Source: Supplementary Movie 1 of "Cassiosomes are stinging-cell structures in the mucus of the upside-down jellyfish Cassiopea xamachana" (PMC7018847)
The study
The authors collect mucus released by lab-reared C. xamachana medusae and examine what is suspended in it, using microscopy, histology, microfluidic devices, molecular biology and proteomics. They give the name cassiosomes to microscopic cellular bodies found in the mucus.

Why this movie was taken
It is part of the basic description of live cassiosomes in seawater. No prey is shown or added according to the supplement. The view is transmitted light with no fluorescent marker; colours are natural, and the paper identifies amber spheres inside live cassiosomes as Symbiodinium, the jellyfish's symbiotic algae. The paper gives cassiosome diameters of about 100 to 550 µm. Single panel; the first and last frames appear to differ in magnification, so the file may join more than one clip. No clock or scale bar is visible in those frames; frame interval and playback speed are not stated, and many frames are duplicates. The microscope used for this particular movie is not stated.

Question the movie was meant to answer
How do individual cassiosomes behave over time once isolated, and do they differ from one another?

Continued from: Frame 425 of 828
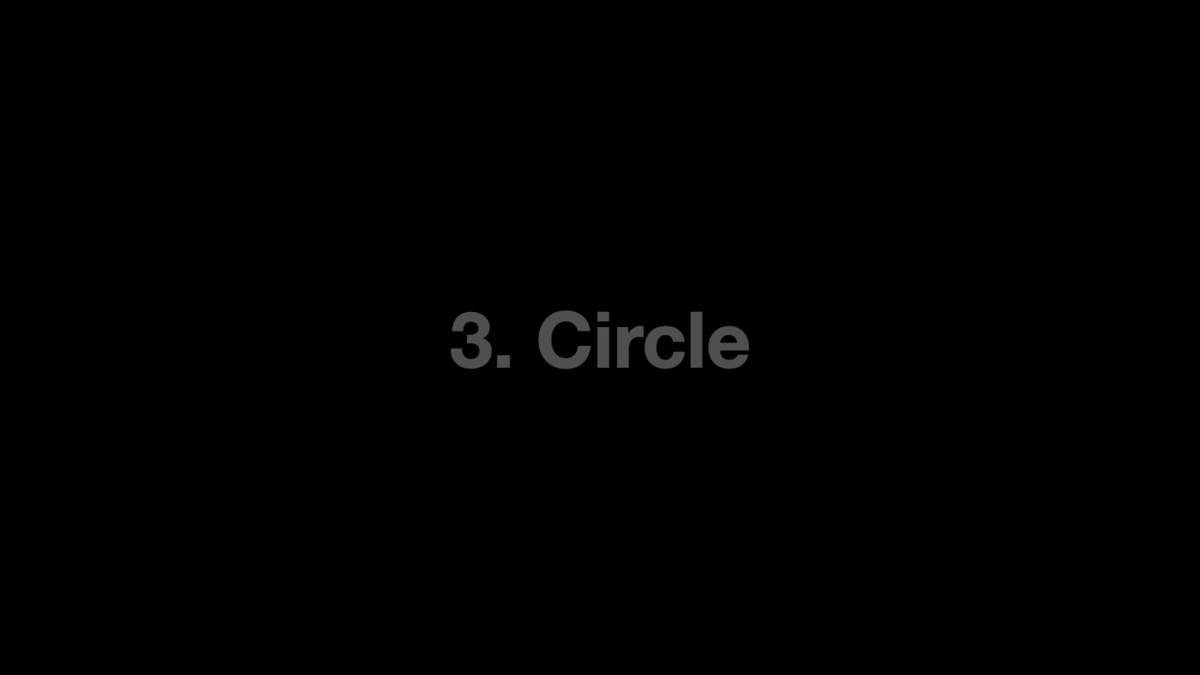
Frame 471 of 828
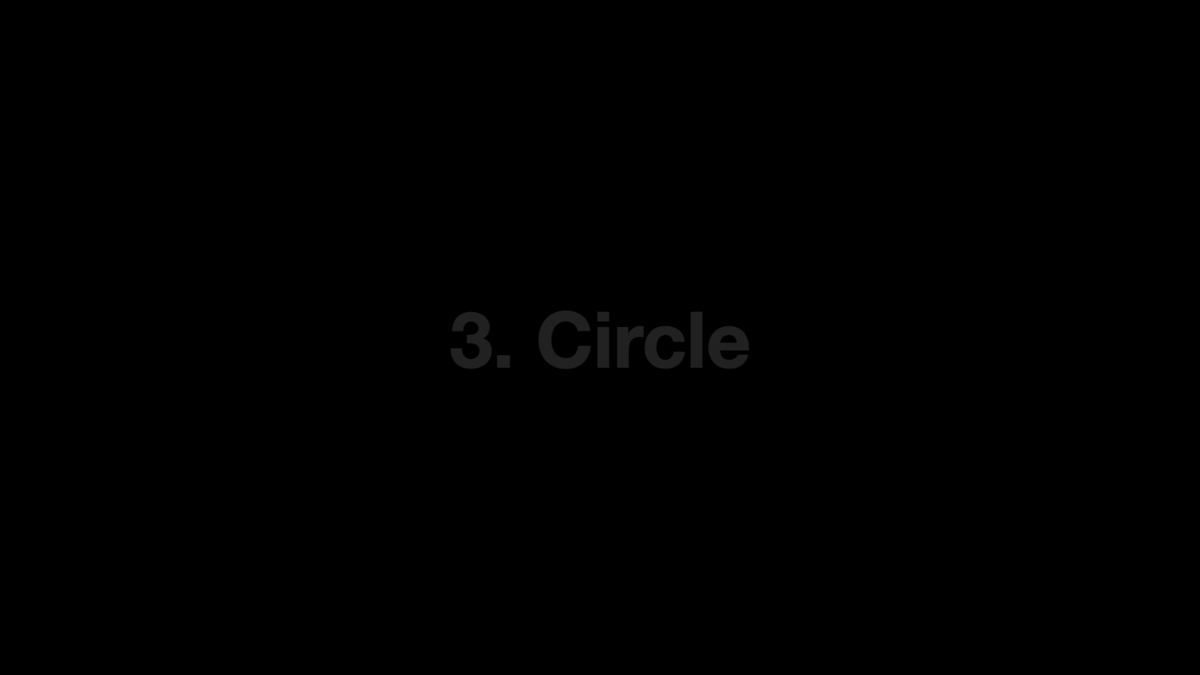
No cassiosome is in view during this interval; the title for the third behaviour, circle, only stays up and fades, so it adds no evidence about how these bodies move or how long they do so. The word does not say whether the body travels a loop; only the coming clip can show whether a cassiosome's midpoint really traces an arc wider than the spinner's.

Each titled behaviour comes with its own separate clip, so the movie has not yet shown one cassiosome changing from one titled mode to another. Gliding, spinning and circling might therefore be fixed by each body's shape and ciliary layout, or be passing states of any cassiosome as its ciliary beat or its contact with nearby surfaces changes. The smaller member of the first pair gives a little support to the second view, because it glided without turning, turned by 40-50°, then glided on with little turning. A fuller change of mode within one continuous clip would strengthen it.

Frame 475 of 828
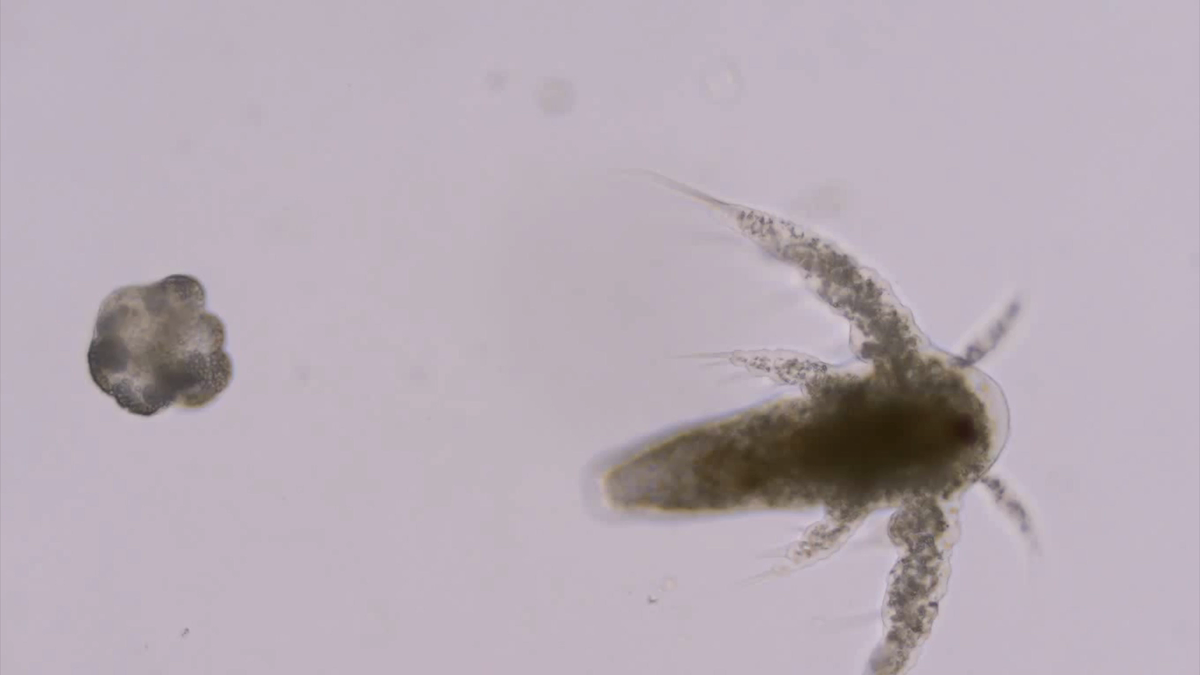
A cassiosome now shares the water with a crustacean nauplius, almost certainly *Artemia* (brine shrimp), the prey used in the authors' own stinging assays. The single dark eye, short antennules, large bristled second antennae and smaller mandibles identify the larva. Its granular tissue stands away from the clear cuticle in the limbs and at the front of the head, which might reflect injury, death or approaching moult; one view cannot say which, or whether a cassiosome was responsible.

The cassiosome is compact, about a third of the nauplius's body length. *Artemia* hatchlings are typically 0.4-0.5 mm long, putting it near 150 µm, within the published range. Beaded lobes crowd one side around a paler core, with no conspicuous amber patch. It lies more than two of its own widths from the larva, so no contact is visible.

Circling is not yet shown. If the nauplius is alive, its limb strokes could stir the water and move the cassiosome, so only motion while the larva and particles stay still would point to ciliary drive.

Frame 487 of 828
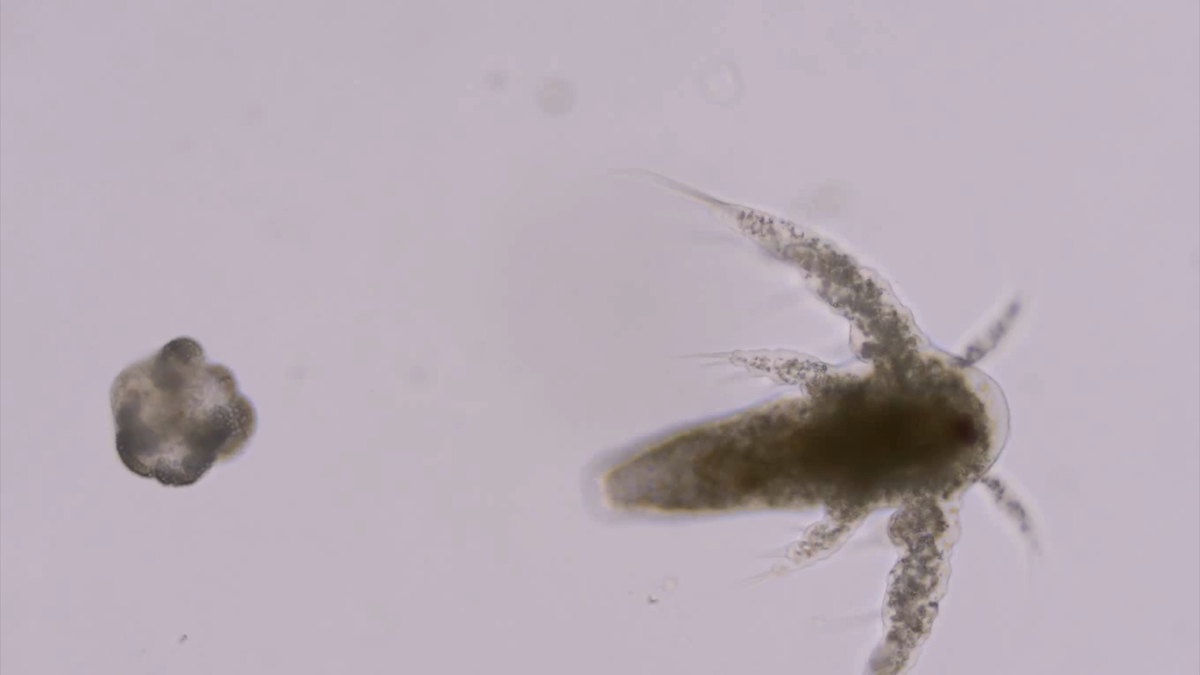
The cassiosome swims and turns at once, the mix of thrust and torque that circling needs. Its midpoint travels about half a body width, while its lobes, keeping their order, swing together anticlockwise by roughly 20-25°. The top lobe also stands out more, suggesting slight tilt. The course bends a little in the same sense as the spin, but this arc is far too short to establish a loop.

The nauplius, with every visible limb and bristle held still, is not stirring the water, and the nearby specks barely shift. That favours the cassiosome's own cilia, still unresolved, over limb-driven flow. The near standstill at first may be a held opening frame rather than cilia starting up.

An active *Artemia* nauplius normally rows almost continuously, so this stillness makes death or immobilisation more likely, although the interval is brief. No sting or contact is seen, so the cause remains unknown.

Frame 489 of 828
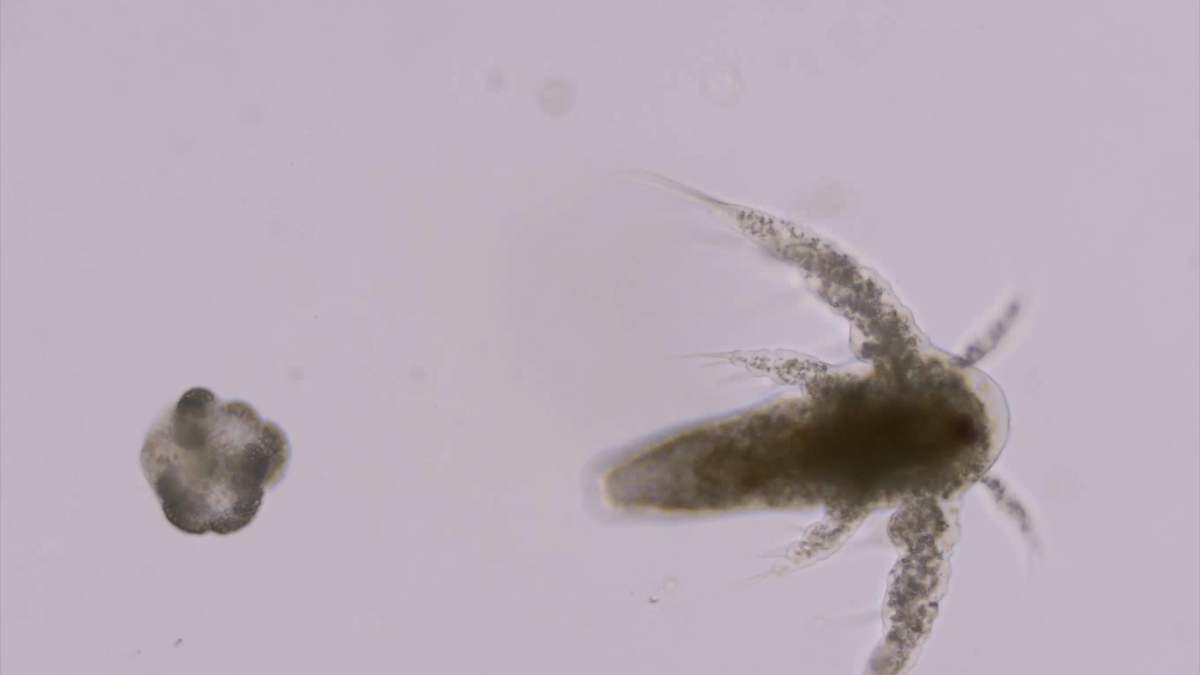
The cassiosome keeps swimming and turning together, and the balance between the two looks roughly steady. Its midpoint advances by about 0.4 of a body width while its lobes and the notch between the two lowest ones rotate another 20° or so anticlockwise, giving a similar travel for each degree of turn as in the previous interval. A fixed ciliary layout supplying constant thrust and torque would do this. If the ratio holds, it should trace a loop roughly 1.1-1.2 body widths in radius, but the path so far is too short to confirm one.

The whole move falls within one frame step, after which the body is unchanged; similar jumps followed by held frames recur at regular intervals in the earlier clips, so this is uneven playback, not a burst of beating. The upper lobe separates further from the core shading, consistent with continued tilting.

The nauplius holds its limbs still and nearby specks barely shift, which again argues against stirring. The cassiosome passes slightly closer to its tail, without contact or evidence of homing.

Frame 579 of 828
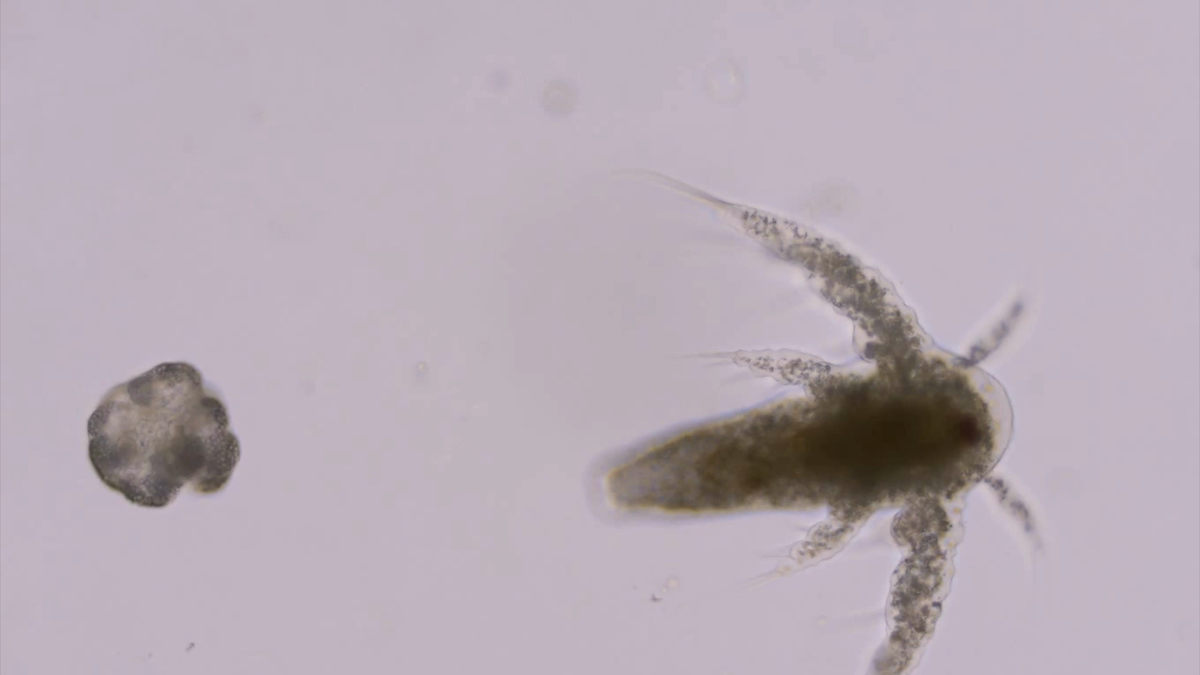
The cassiosome circles, as its title card promised: its midpoint traces nearly a full anticlockwise loop at a fairly steady pace, with a radius a little over one body width, close to the estimate from its first short arc. It also turns almost once on itself, so the same lobes keep facing the inner, leading side of the path. That is what a constant thrust and torque from an unevenly placed, probably ciliary, drive would produce, with no need for active steering.

Faint specks inside the loop barely move, arguing against an eddy unless they are stuck to the glass. The loop does not quite close and bulges slightly, perhaps from small changes in tilt or thrust.

The cassiosome comes within a fraction of its width of the nauplius's tail, then curves away without contact. Its earlier approach was therefore probably part of the loop, not homing. The larva's limbs remain still.

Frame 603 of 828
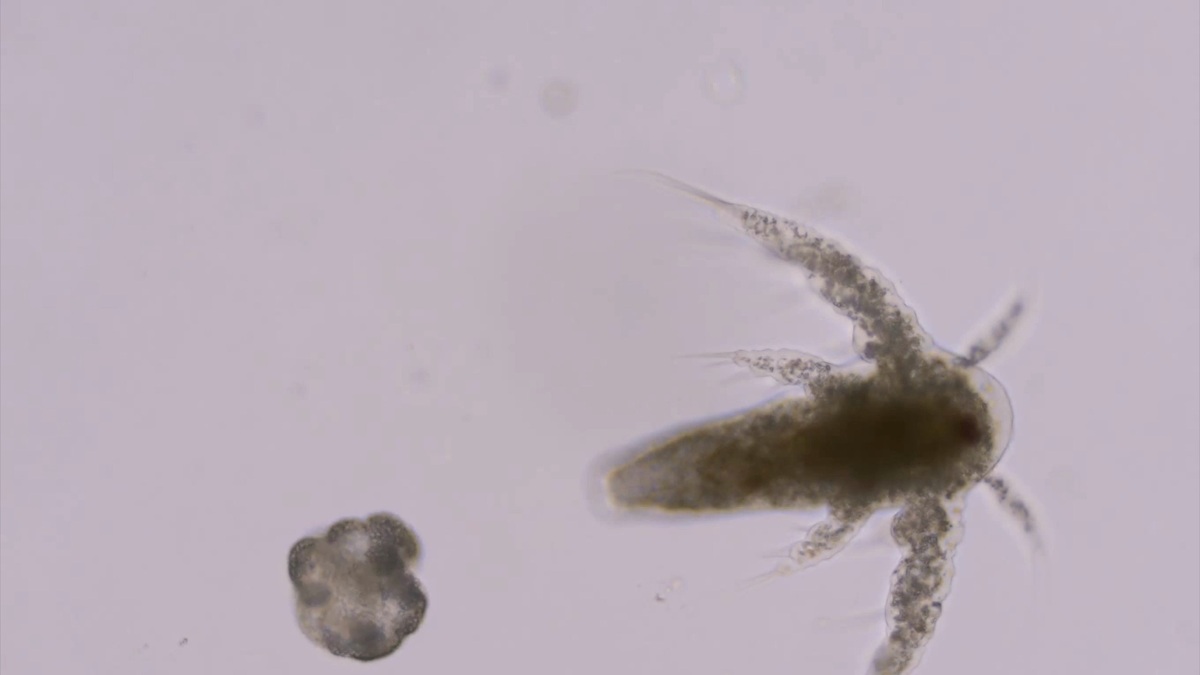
The cassiosome keeps circling, so its combined thrust and torque outlast a single lap: its path curves anticlockwise for another 1.8 or so body widths while the body turns about 80° the same way. Added to the nearly complete loop already followed, this brings it to about one and a quarter turns. Its heading has swung by about as much as its lobes throughout, so the same prominent lobes stay toward the loop's inner, leading side, and the radius remains close to 1.2-1.3 body widths. That agreement supports a fixed, lopsided drive, most likely from cilia we still cannot resolve. The lap does not retrace itself exactly, so the loop's centre drifts a little.

Slight tilting probably makes three inner lobes stand out more separately and shows their beaded surface better, consistent with packed nematocysts; the body keeps its lobes and visibly sheds nothing. The nauplius stays motionless, and a speck near the path barely moves, again weighing against stirring or an eddy. The cassiosome is approaching the tail side again, as the loop alone would predict, so this is no evidence of homing.

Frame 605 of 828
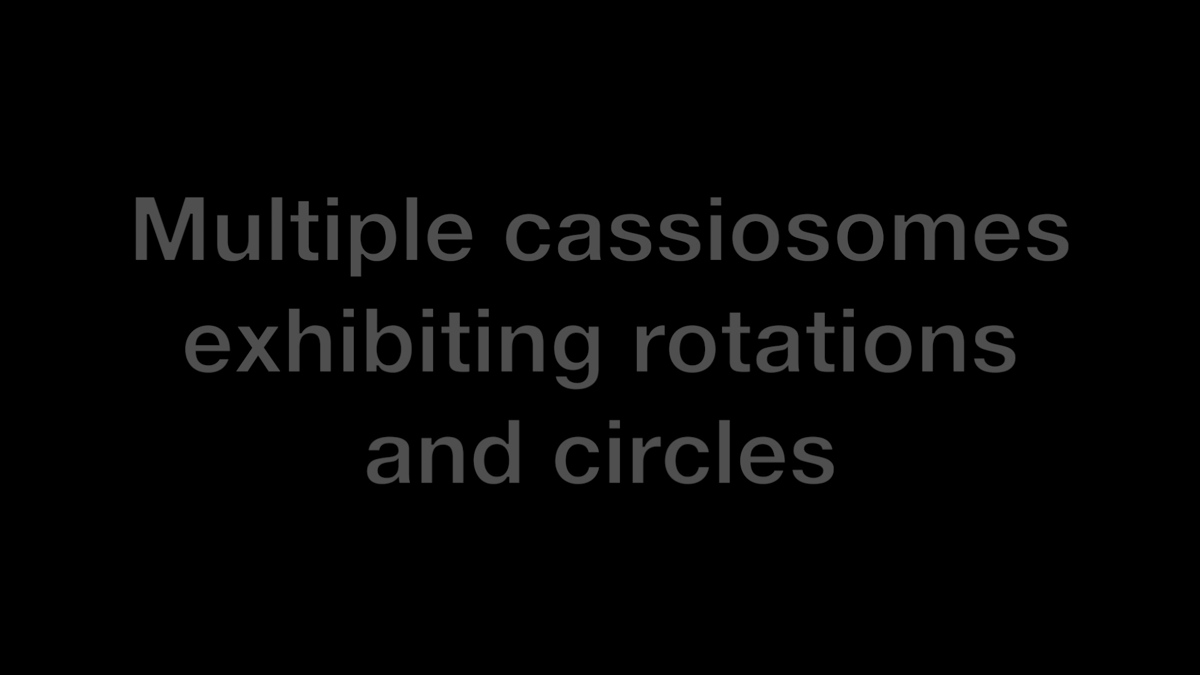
No cassiosome is in view now: the circling clip has ended, and a title card announces multiple cassiosomes showing rotations and circles. The circling body was last seen still on its loop, so this movie does not show how long circling lasts or whether it gives way to another mode.

Several bodies in one field would make a better comparison than the separate clips so far, because neighbours share the same water, temperature and handling. If one spins while another circles, the difference more likely lies in the bodies themselves, probably in lobe shape and the placement of cilia, although depth and contact with the glass could still differ. Opposite turning senses would argue against a single shared eddy, but close neighbours can also turn each other through the flows their cilia create. A body changing mode in mid-clip would suggest that these behaviours are passing states. The card itself tests none of this.

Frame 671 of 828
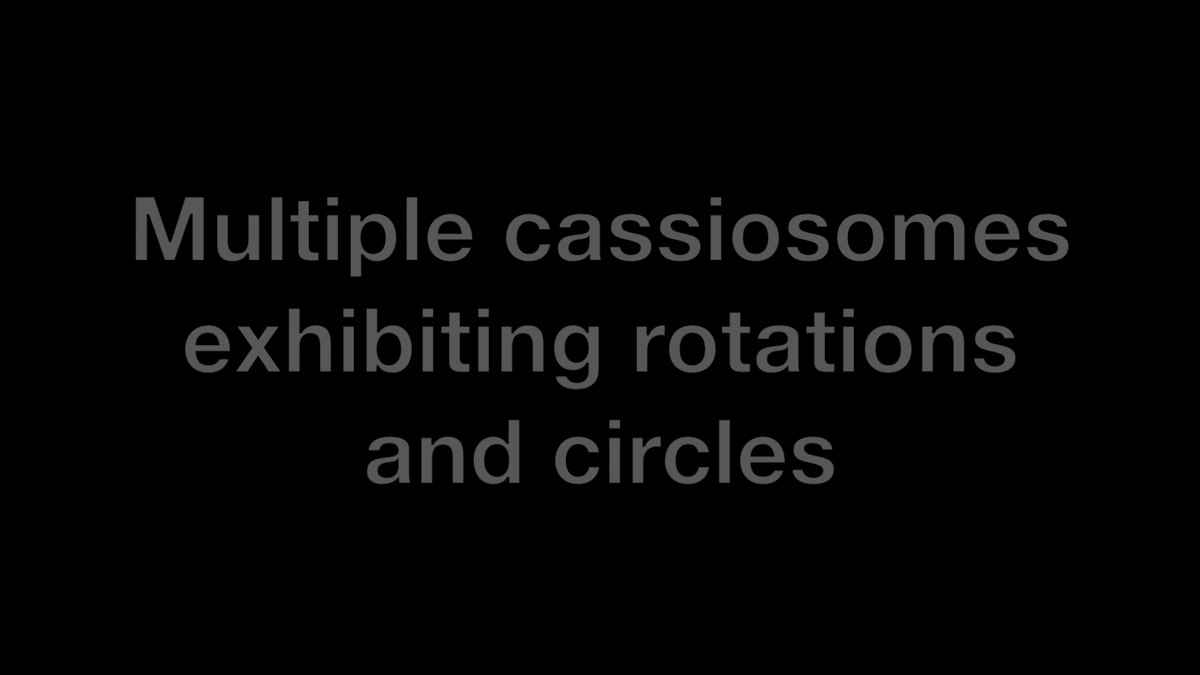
No cassiosome is in view during this interval; the title announcing several of them rotating and circling only stays up and fades, so it adds no evidence about how they move or how long they keep doing so.

The coming group can, however, test a point left open by the single-body clips. The spinner and the circler both turned anticlockwise, but the larger member of the first pair turned clockwise, so a common turning sense is already doubtful. Mixed senses among neighbours would fit cilia and lobes arranged differently on each body. They would not rule out a shared ciliary handedness, though, because the same body flipped over would appear to turn the other way. If all turn alike, a common flow would have to be excluded first, using the suspended particles.

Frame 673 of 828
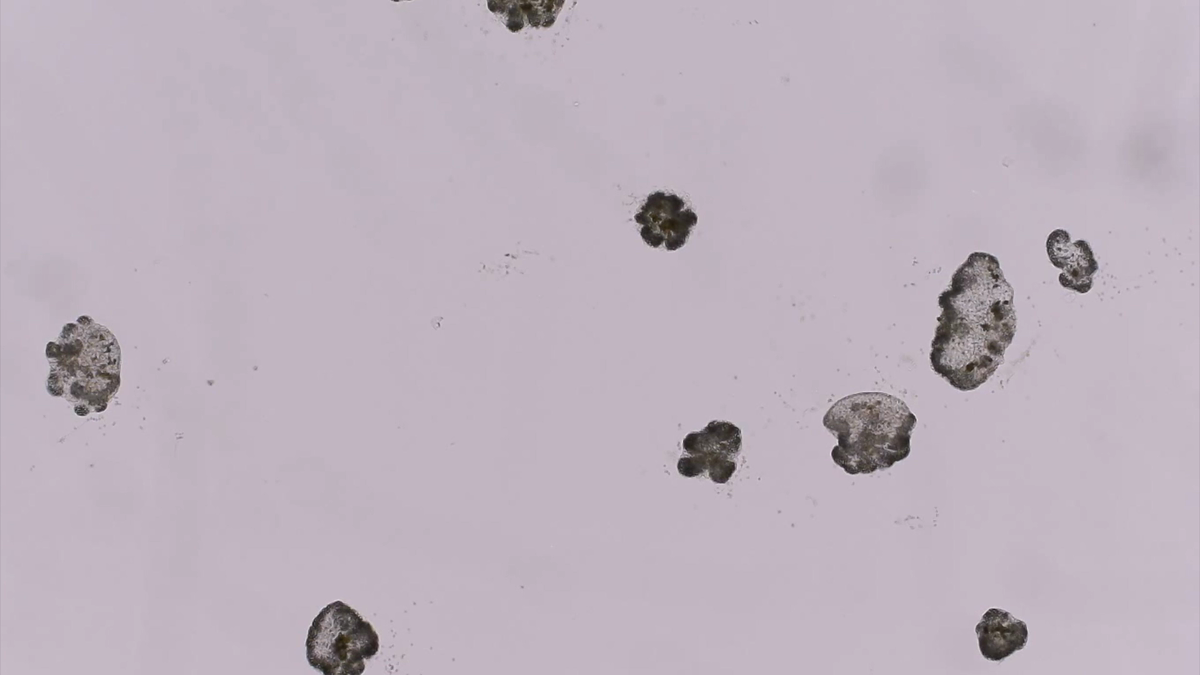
A group of cassiosomes now shares one dish of seawater: seven lie wholly in view and others are cut off at the edges, so individual differences can be compared under the same conditions. The longest is more than two and a half times the length of the smallest, and their architecture varies just as much. One compact body is ringed by dense lobes, another is small with three lobes, a third is small and curved, one carries lobes along only one side, with a smooth, thin-walled dome over its pale core, and the large oval has a thick rim mainly along one flank. Several contain brownish clusters, possibly Symbiodinium, in differing amounts.

If the cilia are concentrated on or between the lobes, which is a guess, the evenly lobed bodies should tend to spin in place and the one-sided ones to circle. A fine fringe of curled threads around the ringed body looks more like adhering mucus or perhaps discharged nematocyst tubules than cilia, though image blending limits the view. Loose specks lie near several bodies, perhaps shed material or debris. This opening view shows no movement yet.

